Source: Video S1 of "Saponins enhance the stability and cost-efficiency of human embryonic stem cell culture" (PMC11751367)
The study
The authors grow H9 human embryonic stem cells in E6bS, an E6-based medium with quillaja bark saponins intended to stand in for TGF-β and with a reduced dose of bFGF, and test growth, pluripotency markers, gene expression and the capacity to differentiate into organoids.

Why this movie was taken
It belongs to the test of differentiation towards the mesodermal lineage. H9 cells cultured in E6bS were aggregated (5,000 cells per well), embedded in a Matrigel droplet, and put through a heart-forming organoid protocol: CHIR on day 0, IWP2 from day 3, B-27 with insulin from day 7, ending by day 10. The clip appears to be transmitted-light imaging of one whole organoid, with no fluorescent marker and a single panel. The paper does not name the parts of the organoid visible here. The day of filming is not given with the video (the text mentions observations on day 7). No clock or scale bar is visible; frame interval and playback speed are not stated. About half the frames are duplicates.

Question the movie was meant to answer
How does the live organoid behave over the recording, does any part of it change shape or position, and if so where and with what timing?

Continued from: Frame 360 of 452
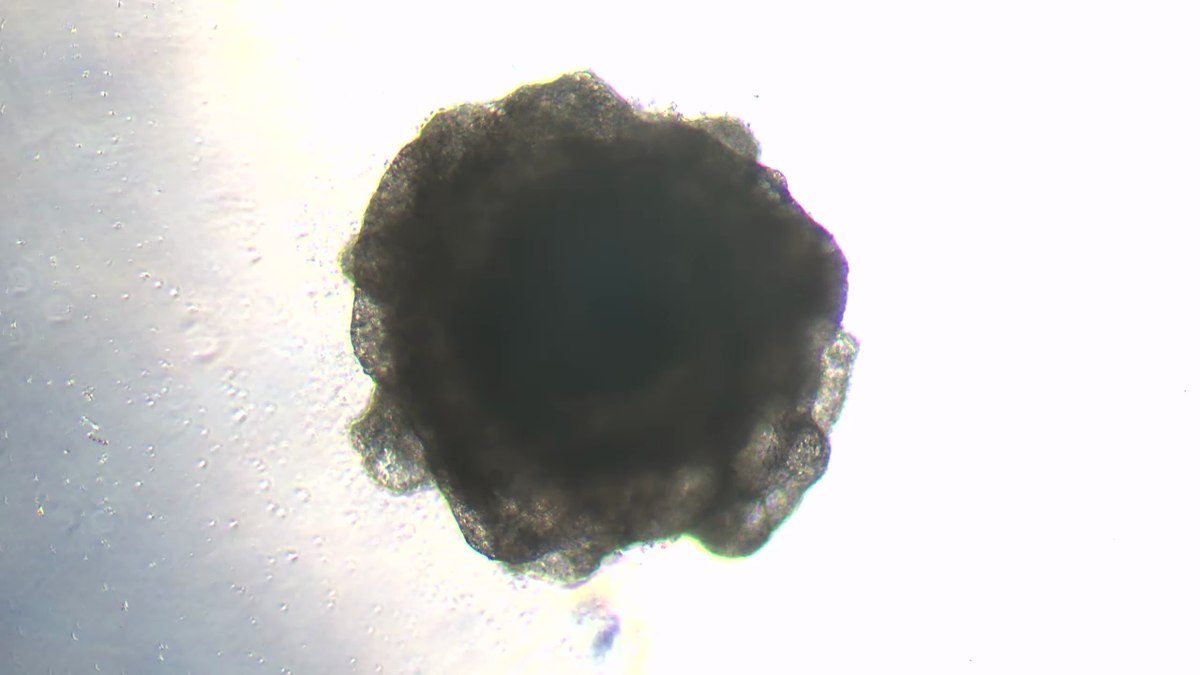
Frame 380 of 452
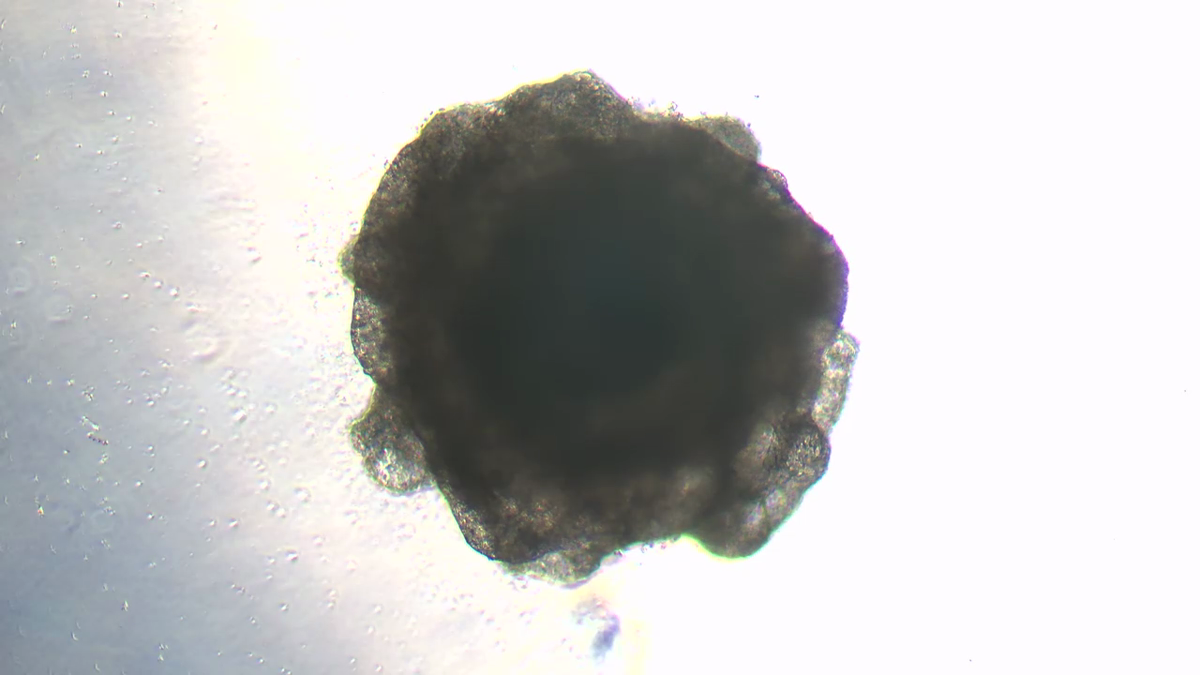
The organoid finishes relaxing from the last contraction and comes to rest, without a new beat. The thin right-hand lobe, the darker lobe beneath it and the tissue joining them to the core recover the remaining part of their displacement, quickly at first and then ever more slowly, until by frame 380 they are almost exactly where they were before the beat.

This long tail has followed every beat. Its early part probably reflects calcium removal and cross-bridge detachment, while the slow end looks more like viscous creep of soft, partly hollow tissue returning to shape. The two cannot be separated from movement alone. The absence of a twitch here is expected, because these frames lie early and midway in the cycle, from about 4 to 24 frames after the peak, and the preceding intervals were 42 to 45 frames apart for all but the early beat. The rim therefore shows a relaxed phase, not silent tissue.

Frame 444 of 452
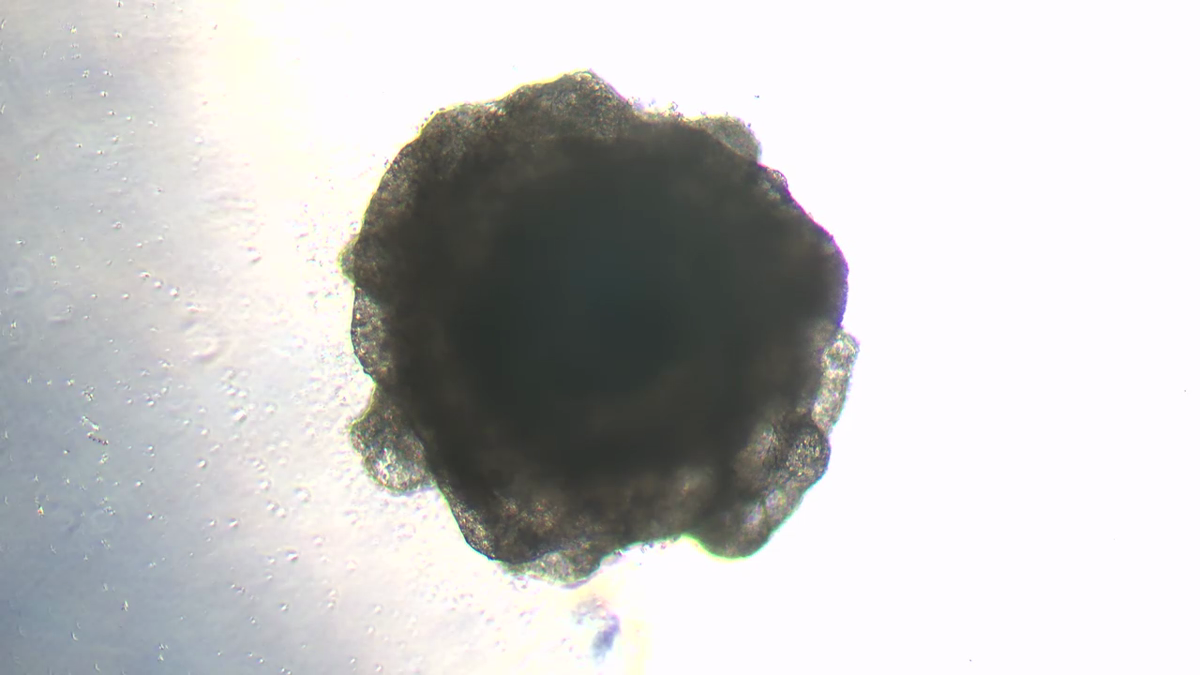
The organoid beats once within this stretch, peaking at about frame 401, and is already in its next contraction at frame 444. That last frame catches the sequence: the left-hand lobes are nearly halfway through their stroke, while the right-hand rim is still being displaced slightly the opposite way. The right-hand lobes and, to a lesser degree, the tufted lower margin were carried along and recovered after the frame 401 beat.

The two upstroke intervals here are about 46 and 47 frames, the longest so far, compared with 42 to 45 between the other ordinary beats. The pacemaker may be slowing a little, through cooling on the microscope stage for example, but two intervals are too few to separate a trend from ordinary variation. The strokes have kept the same size, and the relaxed outline between beats shows no tearing or lasting shortening, so the tissue tolerates repeated contraction. Such small strokes, about 0.2% of the organoid's diameter, would suit immature muscle with sparse myofibrils working against a thick, largely passive mass.

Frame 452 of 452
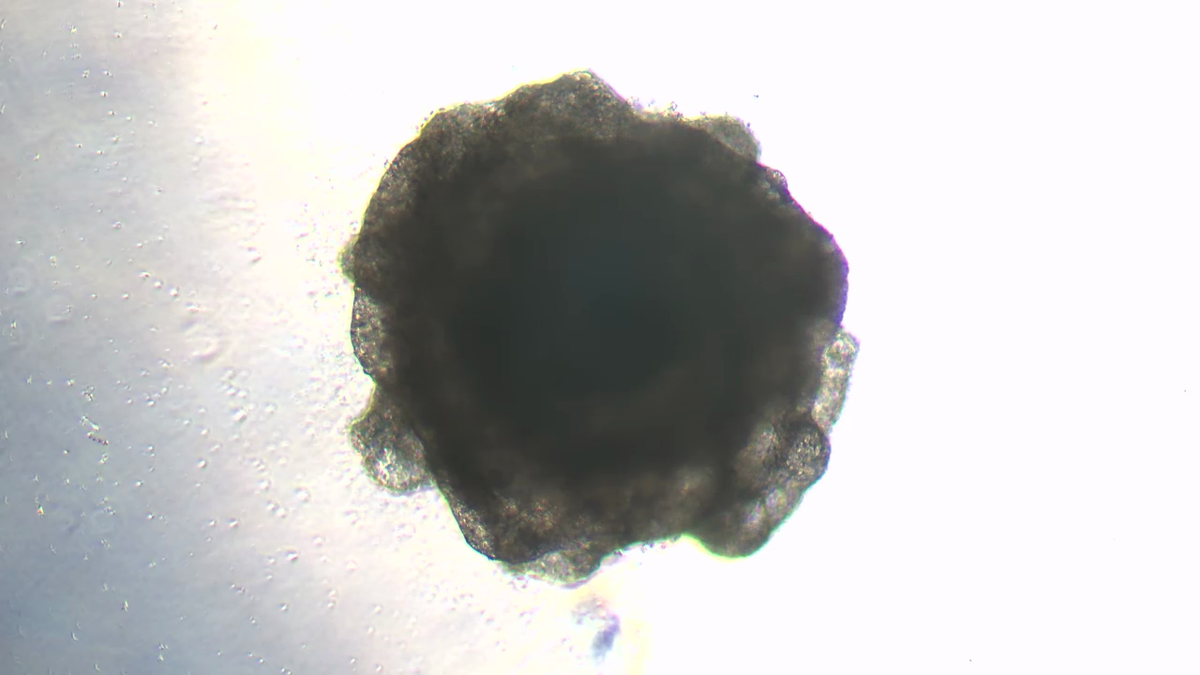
The organoid ends the recording in the middle of a beat. From frame 444 to 452 the left-hand rim reaches its furthest point at about frame 446, the right-hand lobes swing back and peak near 448, and both are then relaxing. At the last frame the tissue is still displaced, so the clip stops before the resting shape returns.

This is the eleventh beat, and it repeats the pattern of the earlier ones: left-hand lobes first, top and right-hand rim about two frames later, a slow recoil, and no movement of the particles. Across the movie the beats recur about every 43 frames with one early beat, and the size of the stroke does not decline. Rhythmic, self-starting, coordinated movement across the whole visible rim is strong functional evidence that this organoid contains coupled, force-producing cells, most likely cardiomyocytes. It does not show how many there are, where the pacemaker lies, or whether the opaque core contracts.

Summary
This organoid beats spontaneously. Its whole visible rim twitches eleven times, with the left-hand upstroke at about frames 14, 57, 99, 143, 179, 221, 266, 309, 352, 398 and 444. Each twitch rises in three or four frames and recoils more slowly, losing half of its displacement in about four frames and keeping a tail for some twenty more. The stroke is about 1 pixel, roughly 0.2% of the organoid's diameter, so it is hard to see in separate stills. The silhouette shrinks by about 0.1% at each beat, and the particles around the organoid do not move.

Coupled cardiomyocytes are the most likely cause. In other cultures, calcium released on each action potential shortens sarcomeres, gap junctions spread the excitation, and calcium removal lets elastic tissue recoil. Published heart-forming organoids grown by a similar Matrigel, CHIR and IWP2 protocol usually start to contract between days 7 and 10 (PMC8192303). No marker confirms the cell type here. The relaxed outline shows no clear swelling or lasting contracture; a very small creep of the baseline accompanies steady dimming of the light and is not read as growth.

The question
The organoid keeps its overall shape and position between beats, and at each beat it is drawn slightly toward the shoulder above its left-hand lobes. The left-hand lobes and upper-left rim move first, and the top and right-hand rim follow about two to two and a half frames later. The right-hand lobes make some of the largest strokes, and the lower margin moves least. The beats come about every 43 frames, with ordinary intervals of 42 to 47 and one short interval of 36. Frames 33, 294 and 380 show essentially relaxed tissue; frames 143, 351 and 444 catch upstrokes, and frames 23, 360 and 452 catch recoil. The rate in beats per minute is unknown because the frame interval is not given. The opaque core could not be followed.

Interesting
First, the movement travels. The right-hand and top rim are displaced slightly the opposite way before they swing, as if stretched by tissue that shortens earlier. That fits a contraction spreading from the left-hand side, and calcium imaging of similar organoids has shown both circular patterns and wavefronts from one starting point (PMC8192303). I am fairly sure of the mechanical order and less sure of its cause: delayed mechanical transmission is possible, and in cardiomyocyte sheets contraction need not begin in the order of electrical excitation (PMC7511828). Calcium or voltage mapping would test it.

Second, the beat near frame 181 comes early and has a different form: a larger, briefer left-hand stroke and a weaker one at the top. The next beat follows after about 42 frames, with no compensating pause, which suggests that the pacemaker fired early or was reset. This could be an ectopic beat or an irregular immature pacemaker, and dropped frames cannot be excluded as a cause of the short interval. My confidence is moderate; longer timed recordings with voltage imaging would show whether it recurs.

Third, the translucent, partly hollow-looking lobes are carried with the rim. They may be a passive outer layer riding on hidden muscle, since similar organoids have a compact myocardial layer beneath looser tissue containing endodermal islands (PMC8192303). This is a guess; sections stained for cardiac troponin T, SOX17 and CD31 would test it.

